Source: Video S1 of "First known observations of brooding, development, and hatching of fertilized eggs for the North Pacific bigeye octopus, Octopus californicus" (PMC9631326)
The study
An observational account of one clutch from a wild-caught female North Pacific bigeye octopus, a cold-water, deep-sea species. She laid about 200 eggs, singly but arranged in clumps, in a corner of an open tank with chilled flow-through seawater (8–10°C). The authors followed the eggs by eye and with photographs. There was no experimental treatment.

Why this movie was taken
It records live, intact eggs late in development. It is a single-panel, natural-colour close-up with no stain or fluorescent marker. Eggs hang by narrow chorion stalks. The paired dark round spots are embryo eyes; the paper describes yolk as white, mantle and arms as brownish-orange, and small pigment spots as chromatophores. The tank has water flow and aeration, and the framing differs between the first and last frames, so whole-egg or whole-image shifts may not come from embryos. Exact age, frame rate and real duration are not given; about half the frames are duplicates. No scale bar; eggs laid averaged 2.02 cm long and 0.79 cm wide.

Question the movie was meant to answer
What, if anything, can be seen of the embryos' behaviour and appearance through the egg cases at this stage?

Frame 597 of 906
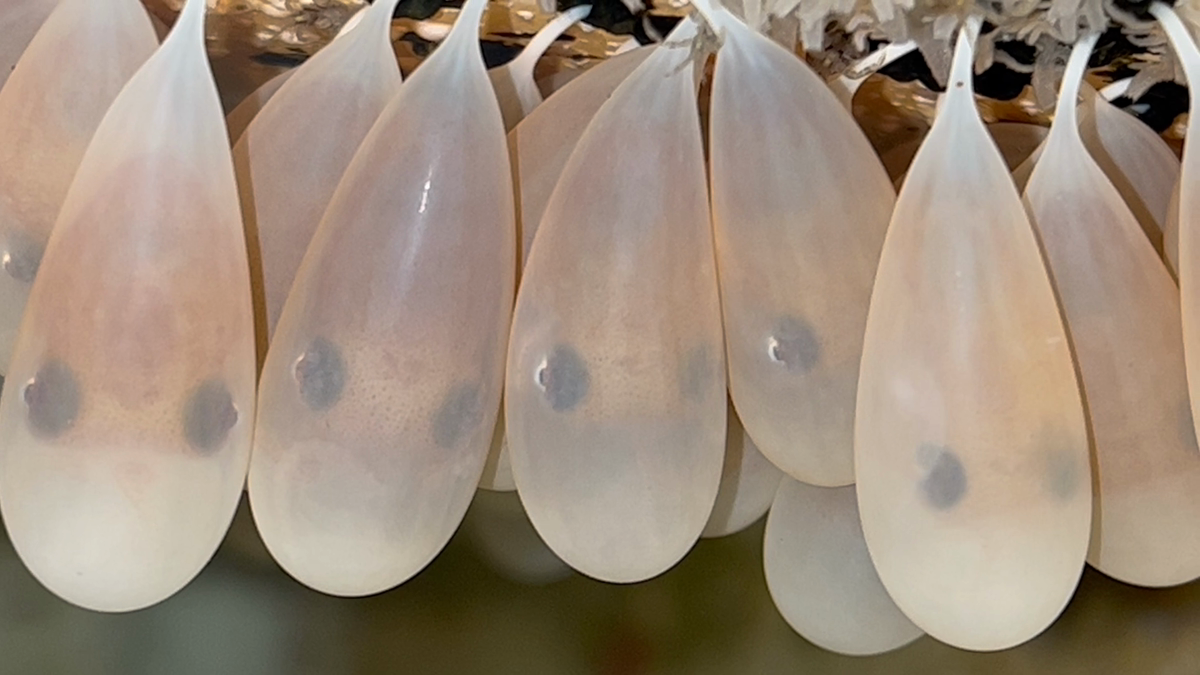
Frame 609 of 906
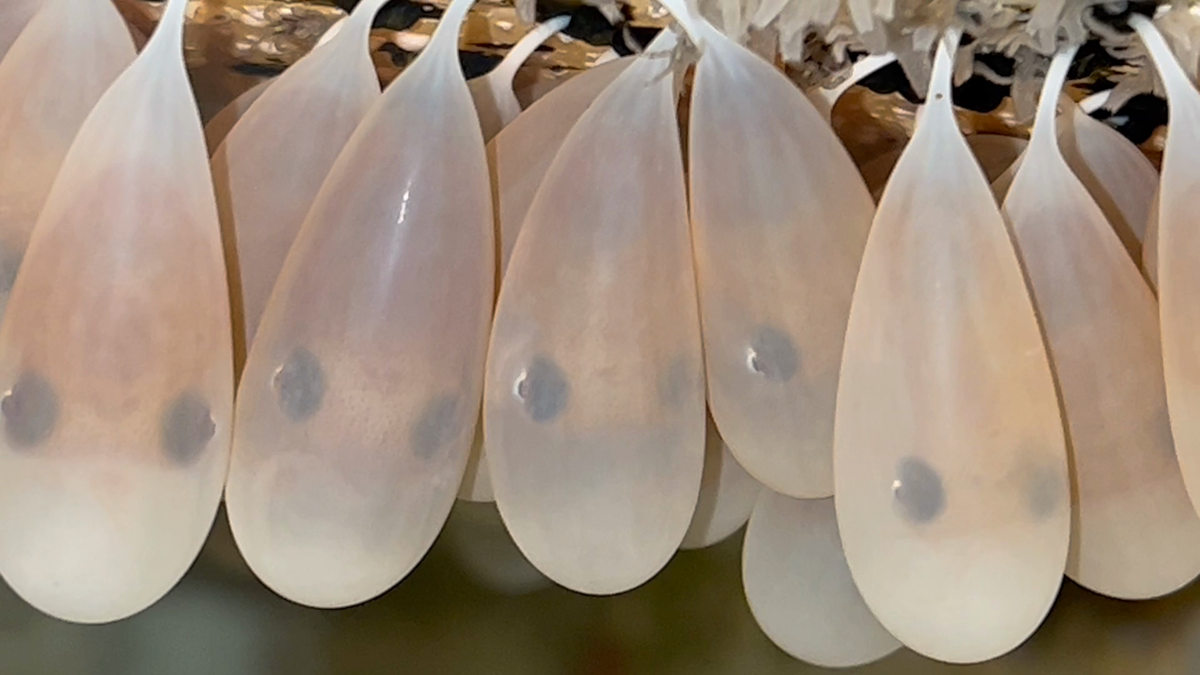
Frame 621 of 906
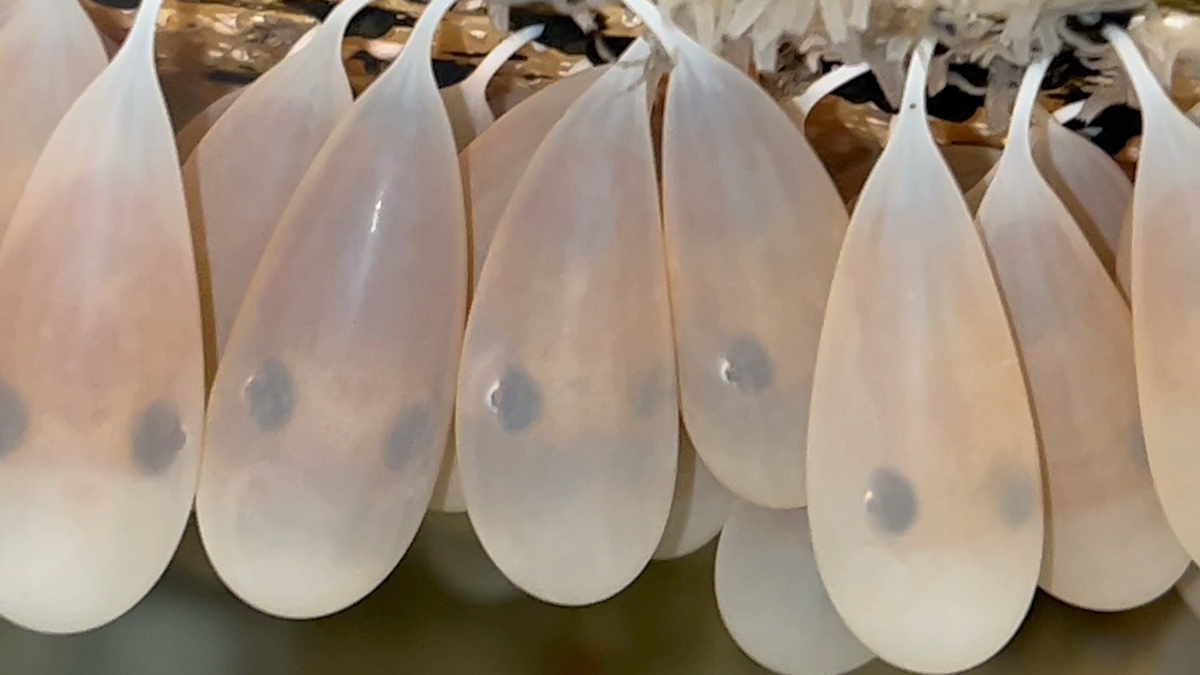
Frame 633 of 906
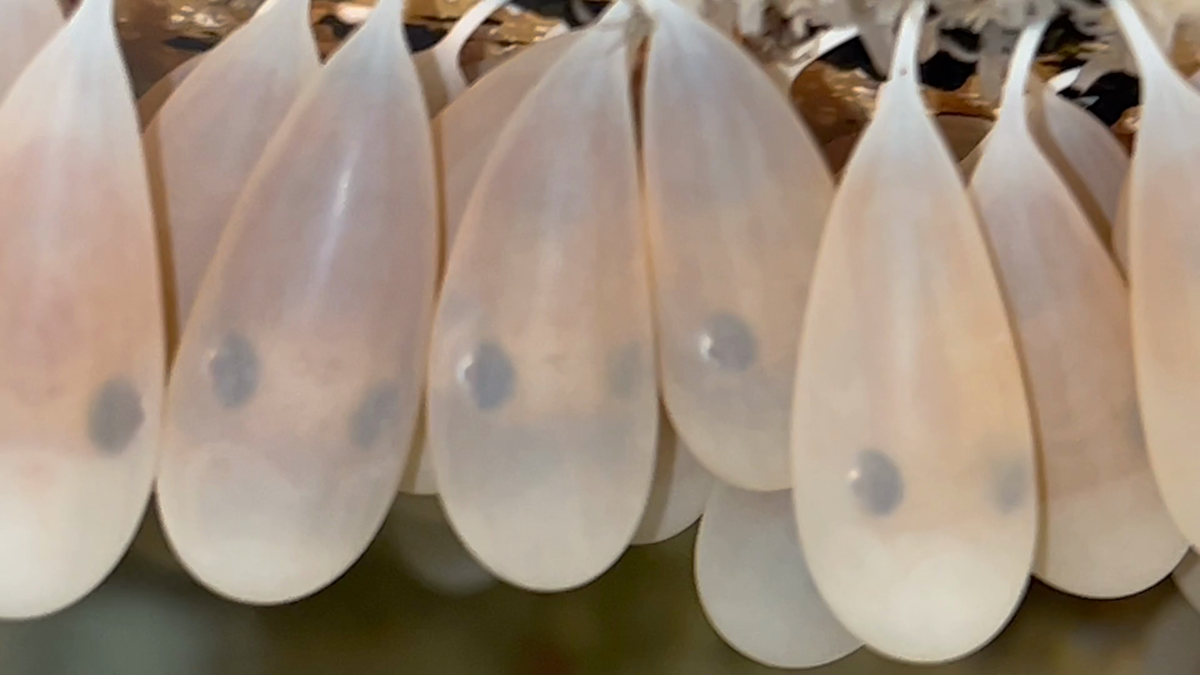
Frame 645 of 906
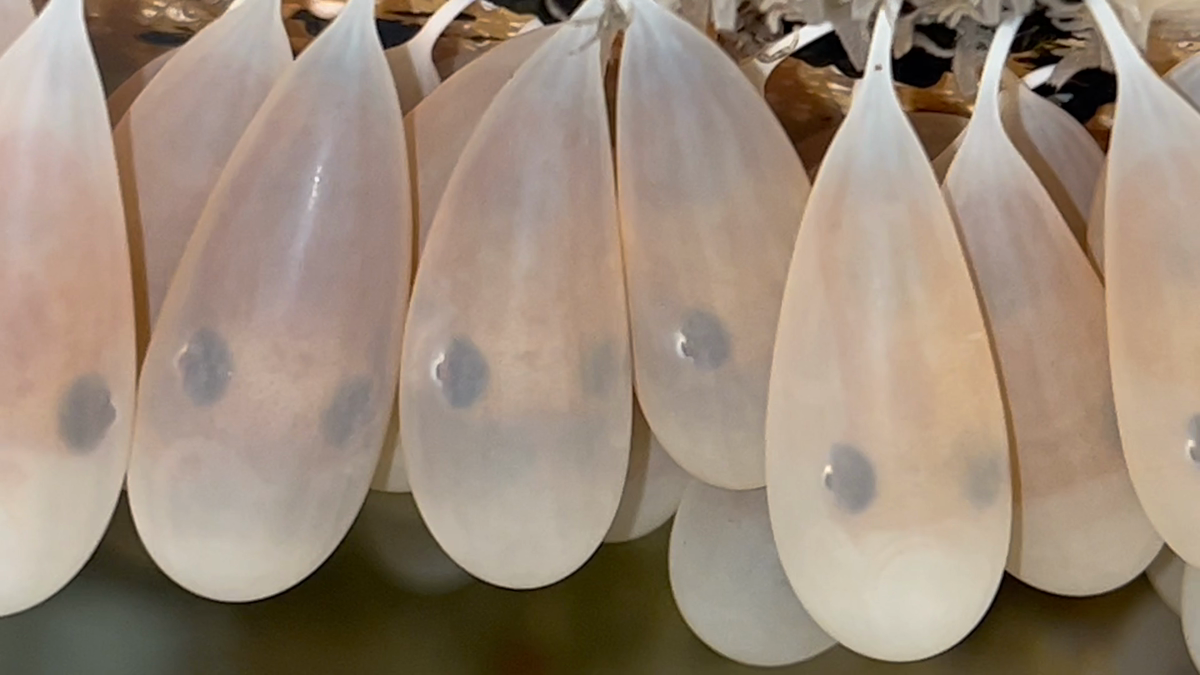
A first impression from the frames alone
Mantle strokes come in an irregular cluster and can be uncoupled from head movement. Frames: after a long hold, the mantle tip reaches into the stalk end near 605, 633 and 697 and shortens after each stretch, most strongly near 741. Between 609 and 671 the eyes keep nearly the same places in the chorion, so the mantle changes length without the body sliding. Neighbouring mantles do not match it. Inference: the mantle motor system can act separately from whatever moves the head, so this may be early episodic ventilation and not only a body push. Spontaneous motor practice is an alternative. No water flow through the mantle cavity is visible.

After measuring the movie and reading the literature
Unborn octopus works its mantle in one burst
In one late-stage deep-sea octopus embryo filmed inside its egg, the mantle stretched three times at uneven intervals while the head moved far less, and the bout ended with the whole body shifting toward the egg stalk.

What this movie cannot show comes first: no fluid movement, no real rate, no trigger and no second cluster. Everything below is one bout in one embryo.

The right foreground embryo was measured relative to its own egg case, because the camera moves and enlarges the picture by about 3%. The strokes remain. The mantle tip extends at frames 605, 633 and 695 and retracts at 619, 675 and 741, by 24, 55 and 96 px, at uneven gaps (28 and 62 frames). Quiet-time jitter is 1-3 px SD. The reader's frames are confirmed.

In 6 of 7 phases of the bout the mean head position moves at most 36% as far as the tip, and under 20% in 4 of 7. In the seventh, after 741, tip and head move about 40 px stalkward together. The head is not still, however. The embryo rolls: the right eye moves 16-29 px in three phases, and at first it mirrors the tip (r = -0.98). Optic flow agrees that mid-mantle moves more than eye level in 697-741 (26-31 against 9-14 px), but disagrees with the eye tracks in sign and misses the stroke at 605-619. A delayed tip-head relation is not excluded. So unequal movement is shown; independence is not.

Strokes appear in 1 of 5 eggs measured. Neighbours e2-e4 show none in this window; e1 drifts and leaves the frame. The same embryo held one earlier extension until about 187, and e4 had one small event near 229-289 with its eye rising about 10 px.

The cause is inferred. A drawn-in mantle at 741, changes at the mantle edge and a pale structure behind the left eye fit a mantle pump with a moving funnel. But the pale loop may be an arm, it spans both extension and retraction, and its phase was not measured. A passively braced head would give the same unequal movement. I put mantle-pump activity in the broad sense at 60% and effective ventilation at 20%.

The paper reports only 'slight movements'; all three figure files were opened. The nearest paper, the Octopus vulgaris atlas, already lists mantle contraction in the egg at stage XVIII.1. What is left as new is a stroke-by-stroke description in one embryo of another species. Video S2 is later and does not test it. Known frame rate, particles inside the case, altered oxygen and many eggs are needed.

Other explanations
1. Head-retractor or body-wall muscle shortening with the head braced: about 25%. For: tissue at 250-340 px shifts bodily headward 26-31 px in 697-741 while eye level moves 9-14 px. Against: mantle-edge and pale-structure changes start with the first stroke. Can coexist with pumping. Not separable here.

2. Roll or tilt changing projected length: contributes; about 8% as main cause. For: eyes move oppositely at 675-695, and the right eye moves 29 px at 571-605 with r = -0.98 to the tip. Against: the largest shortening (96 px) has only -7 and -2 px axial eye movement, although both eyes shift 12-18 px sideways, so some turning remains.

3. Hatching or start of reversion: about 4%. For: stretching mantle movements start hatching in O. vulgaris. Against: large yolk, mantle at stalk end, return to rest.

4. Chromatophore paling moving the colour boundary: about 2%. For: mantle colour fades at 570-680. Against: tip edge visible in frames; 30% and 50% crossings agree.

5. Camera pan, zoom, focus or exposure: about 1%. Pan at 597-671, but strokes survive registration, the largest comes after the pan, and e2-e4 stay still.

A trigger by light, flow or handling was not tested.

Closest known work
Nearest: PMC7164171 (opened), O. vulgaris staging atlas. Stage XVIII.1 is listed as 'Embryo more active in egg (mantle contraction)', before second reversion; hatching begins with stretching mantle movements. Same: mantle contraction in the egg in a late octopus embryo. Differs: small-egg species; no stroke timing or head reference in the passages read. Left as new: stroke-by-stroke description in one O. californicus embryo, with the head moving less than the mantle.

PMC12649247 (opened), Amphioctopus kagoshimensis: stage XVIII embryo 'capable of movement within the egg'; no mantle kinematics in the passages read.

PMC9631326 (source, opened): slight movements only.

PMC12425330 (opened): no match for contraction or ventilation terms.

PMC5445181 (search abstract only): cuttlefish raise ventilation 85% at 50% oxygen; not embryos.

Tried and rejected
First tracking script ran out of memory. Scratch and bottom-tip templates slipped in the pan (about 600-670) and were replaced by speck plus bottom edge. The 50% colour crossing is bistable at about 90-185, so no stroke count is given there. A neighbour threshold unstable for e3 and e4 was replaced by profile correlation, which itself saturates on the active egg. Flow at the tip was rejected. Separate motor control and a real-time rate are not claimed. The call budget did not allow a further test of pale-structure phase.

